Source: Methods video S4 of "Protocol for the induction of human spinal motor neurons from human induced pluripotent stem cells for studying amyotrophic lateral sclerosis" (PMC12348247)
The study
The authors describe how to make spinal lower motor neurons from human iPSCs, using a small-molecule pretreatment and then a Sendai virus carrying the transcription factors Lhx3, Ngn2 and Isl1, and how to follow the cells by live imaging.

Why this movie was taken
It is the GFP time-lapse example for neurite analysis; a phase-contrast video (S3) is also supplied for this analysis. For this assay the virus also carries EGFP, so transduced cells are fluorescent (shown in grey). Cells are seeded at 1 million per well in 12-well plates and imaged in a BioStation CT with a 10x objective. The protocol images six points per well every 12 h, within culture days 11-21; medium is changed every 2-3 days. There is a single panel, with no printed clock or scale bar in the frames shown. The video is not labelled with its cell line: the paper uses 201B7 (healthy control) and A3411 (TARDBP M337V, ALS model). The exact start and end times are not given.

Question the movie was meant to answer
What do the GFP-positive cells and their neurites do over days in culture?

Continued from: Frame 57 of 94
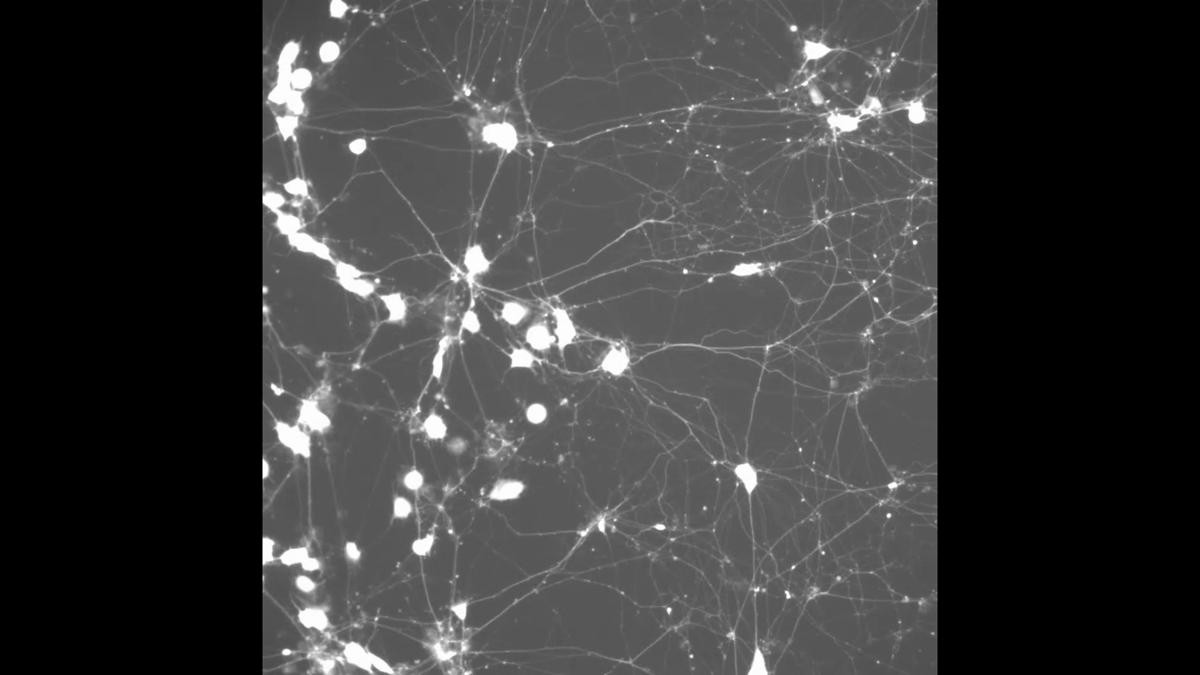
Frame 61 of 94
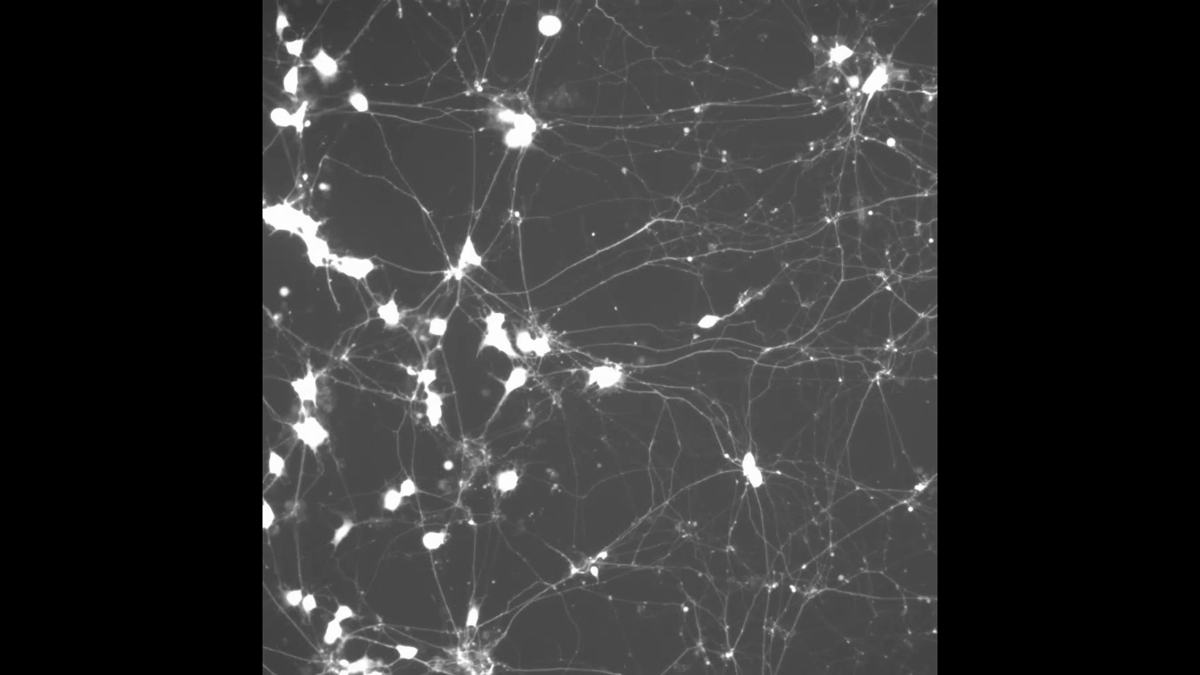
The neurons keep adjusting traction and adhesion along a scaffold whose main links hold. Over one sampling, probably about 12 h, the left-hand chain packed into a nearly continuous mass, and its end drew away from the next soma, which now stands apart with spiky processes. The star junction barely shifted; in phase contrast its cells have drawn apart from the aggregate below into a smaller clump, still at the point of convergence. Central somata drew closer together, and one now has a tapered process pointing down toward the tangle below. The spindle cell right of centre probably translocated inward, pulling away from its rod of EGFP-dark cells on a thin process. At lower right, the spindle soma is gone from the lower edge and probably left the field in the direction it was moving. The neuron above now looks two-lobed, but phase contrast already showed two bodies there, so an existing pair has rearranged rather than gained a member.

The beaded path to the upper-right cluster gave way to thinner, straighter neurites with few beads, so one beaded process may have been lost while its neighbours survived. The smooth round cell below centre is gone, probably washed off, since the background drops as after a medium change. The rounded upper-left cell now probably sits on neurites a little higher, which weakens rounding as a sign of death.

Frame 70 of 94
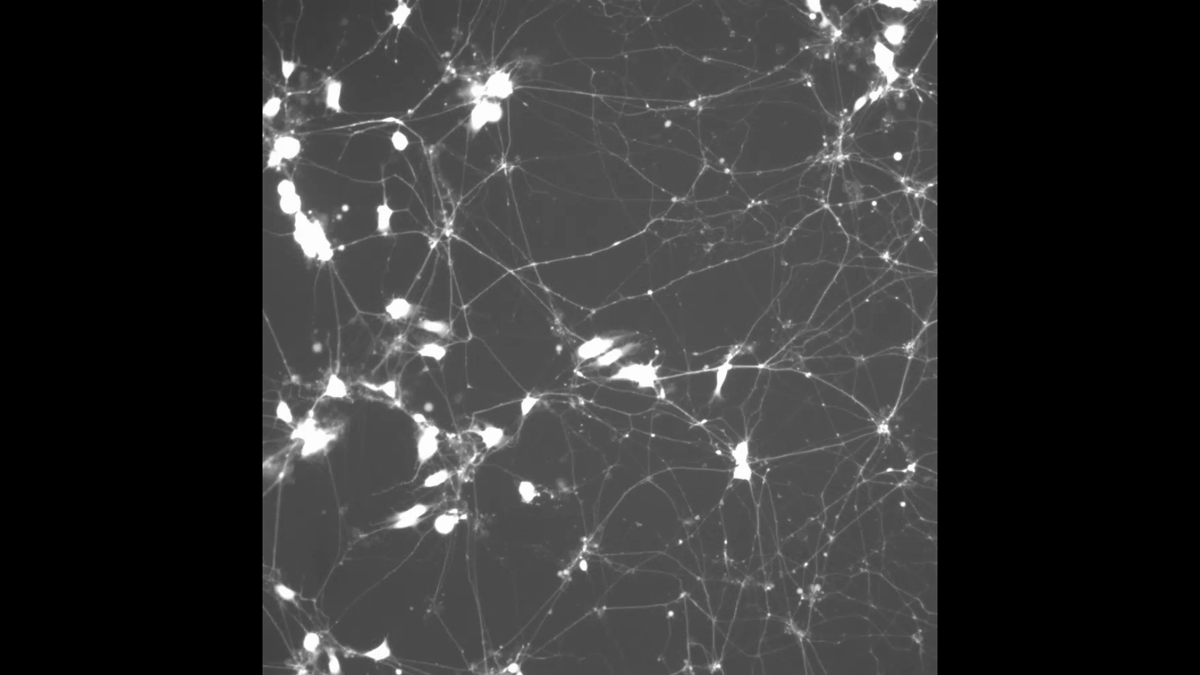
The neurons are trading one set of pulls for another while their neurite junctions persist. Over probably about a day, the left-hand mass first stretched along its axis, with thick processes running inward and downward. It then drew back into a compact clump with rounded neighbours, and those cables gave way to thin neurites, so adhesion or retraction probably overcame extension. The star junction lost its triangular soma early yet kept converging; phase contrast shows about ten round, EGFP-dark cells still clumped there, so it is a small cell cluster whose labelled member left, not a cell-free knot of neurites.

The central somata separated and rounded, then shifted toward the lower-right neurons. The spindle cell beyond them probably slid down onto their outgoing bundle, its rod of EGFP-dark cells still attached. The lower-right pair barely moved, though a small group of EGFP-dark cells has joined it. Later, the upper-right cluster strung out along its tract, as expected for translocation.

Several central and lower-left somata look broad and soft-edged. Phase contrast shows flat, dark cells beneath the lower-left ones, so they are probably spread cells, possibly non-neuronal. Long neurites still cross the right half, so soma movement has not caused general arbor loss.

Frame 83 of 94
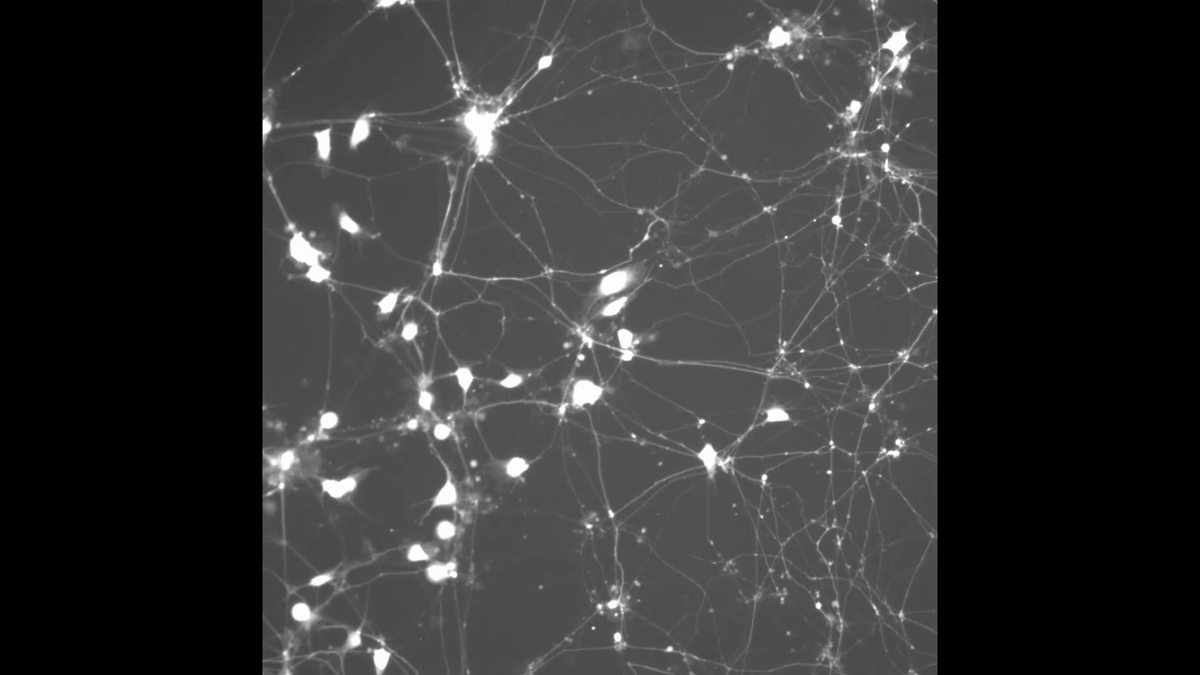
The neurons are gathering fine neurites into fewer, thicker cables between compact soma groups. Over probably a day and a half, the labelled upper-left somata packed closer within a long-standing aggregate, and straight neurites radiate from it. The star junction beneath slid downward and simplified to a small node joined to that aggregate by thick bundles; phase contrast shows the node is still a clump of EGFP-dark cells. Bundling fits axon zippering, in which shaft adhesion draws neurites together while tension opposes it [PMC5478281]. Not every link stayed taut: the long path running right from the star sagged into an arc, then became a curl, so an anchor probably gave way.

The lower-right pair was not lasting: its two somata separated and now stand apart. The spindle cell left its tract and probably joined the central somata along their bundle, since a labelled cell with a similar tapered rod of EGFP-dark cells appears there. The broad, soft-edged central cells stayed together while moving upward.

Below left, the looping neurite tangle gave way to specks and blurred remnants, and many somata rounded, suggesting local neurite breakdown. The EGFP-dark aggregate beneath persists, so this is not loss of the whole group, and arbors on the right also persist.

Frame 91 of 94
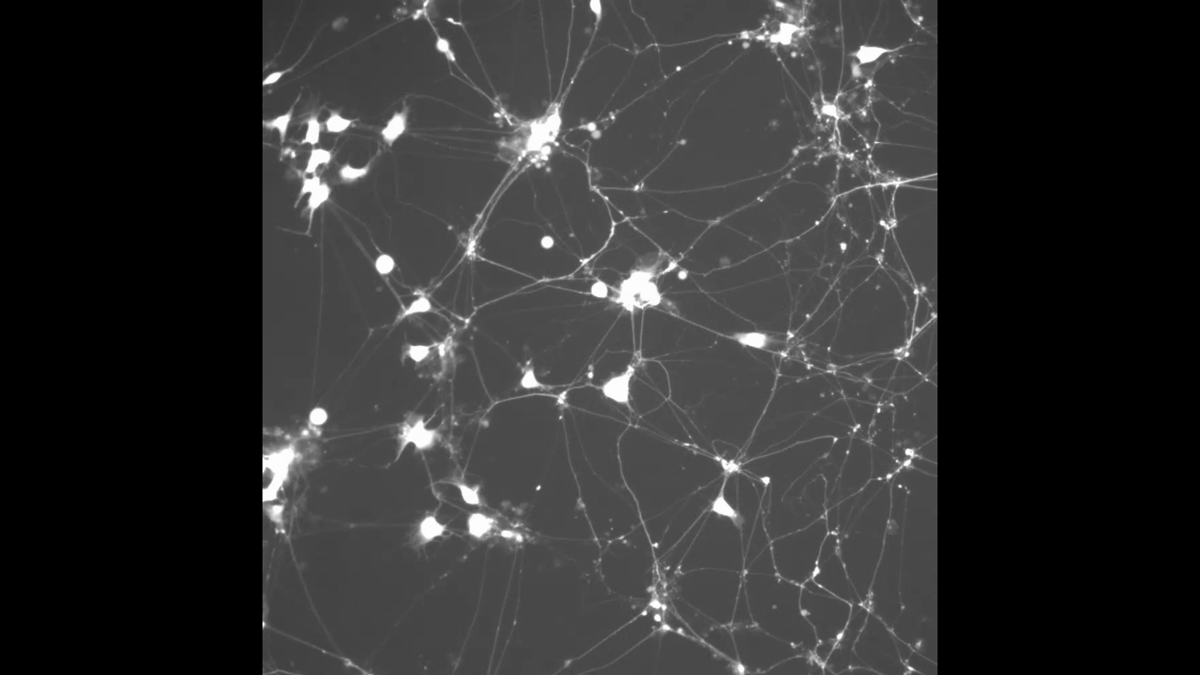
The neurons are compacting further as tension passes between groups, and slack neurites are probably being drawn back into the scaffold. Over probably about a day, the central somata met and packed into one cluster with taut outgoing bundles; phase contrast shows them joining a shared clump of EGFP-dark cells, as expected if cell-cell adhesion holds what traction gathers. The upper-left aggregate shifted inward, yet its thick bundles still reach the small cellular node. Near the former curl, a thick cable now links the two clusters, so loss of one anchor probably left neurites free to re-bundle.

At far left, the clump moved upward and joined a looser group of spiky somata, some probably from outside the field. At lower right, a soma slid out of its hub while the hub, which still holds EGFP-dark cells, stayed convergent. Its former partner climbed onto the central bundle, as expected for translocation along a neurite tract.

The lower-left corner has lost its labelled somata by departure or death, and phase contrast shows that most EGFP-dark cells have left it too, but straight neurites still cross it. Nearby survivors bear short processes, so the rounding I linked to breakdown was probably partly reversible.

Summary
The factors carried by the virus are known to impose a motor neuron programme, while cytoplasmic EGFP shows each strongly labelled cell's soma and neurites. The 22 samplings, probably 12 h apart and about 4-5 movie frames each, probably span about ten days; background drops every six samplings fit a medium change every three days. Short-process neurons, flatter cells and round cells filled frame 1. By frame 18 (about two days), many round cells had gone and long, branched neurites crossed the gaps. Labelled neurite length in the right half rose about fourfold to a peak at frame 40 (about four and a half days), then fell by roughly 40% by frame 91, as neurites merged into cables and fine branches thinned. The matched phase-contrast video shows that EGFP marks only about a quarter of the cell-covered area at first and nearer a sixth later. The rest is EGFP-dark cells that clump into aggregates, and the labelled clusters and junctions are parts of these. Aggregates formed, strung out along tracts and merged, probably through adhesion, traction and neurite tension. Some neurites beaded or fragmented locally, but many long connections survived.

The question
The movie answers this partly. EGFP-positive neurons extend long, branching neurites early (frames 1-18), build a dense network (frames 27-44), then bundle neurites and gather into changing clusters (frames 53-91). The area of labelled somata falls by about half, mostly by frame 23 and again after frame 57, while the cell-covered area in phase contrast shows no matching fall, so the decline probably reflects loss of labelled cells, crowding or fading viral expression more than general death. Sparse sampling prevents most cells from being tracked and hides growth-cone behaviour. EGFP cannot establish motor neuron identity, synapses or cause of death. With the cell line unknown and no genotype comparison shown, the movie cannot reveal an effect of TARDBP M337V. Overlapping neurites, and EGFP-dark cells that may also bear neurites, make length per cell uncertain.

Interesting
Neurite junctions that look empty in EGFP hold cells. The star junction moved, lost its triangular labelled soma and kept converging (frames 57-70), and phase contrast shows a clump of EGFP-dark cells there throughout and still at frame 91. I am fairly sure these cells are its anchor; what they are is unknown. Nuclear, neuronal and glial markers, with removal of the clump by laser, would test this.

Somata probably travel along bundles, as when chains form and dissolve (frames 27-53) and when the spindle cell moves with its rod of EGFP-dark cells (frames 53-83). I am fairly sure they move, but less sure how. Sparse nuclear labels, imaging every few minutes and myosin II or microtubule inhibitors would separate active translocation from passive pulling.

The right-hand mesh becomes coarser between frames 44 and 91. Beads per neurite length rise by about half, but their number does not clearly rise. In mouse olfactory axons, zippering by shaft adhesion, opposed by tension, shortens the network in this way [PMC5478281]; pruning, early axon degeneration or dimming EGFP could contribute. Membrane, tubulin and mitochondrial reporters, SARM1 inhibition and blinded comparison of 201B7 with A3411 would distinguish these and test for any mutant effect.

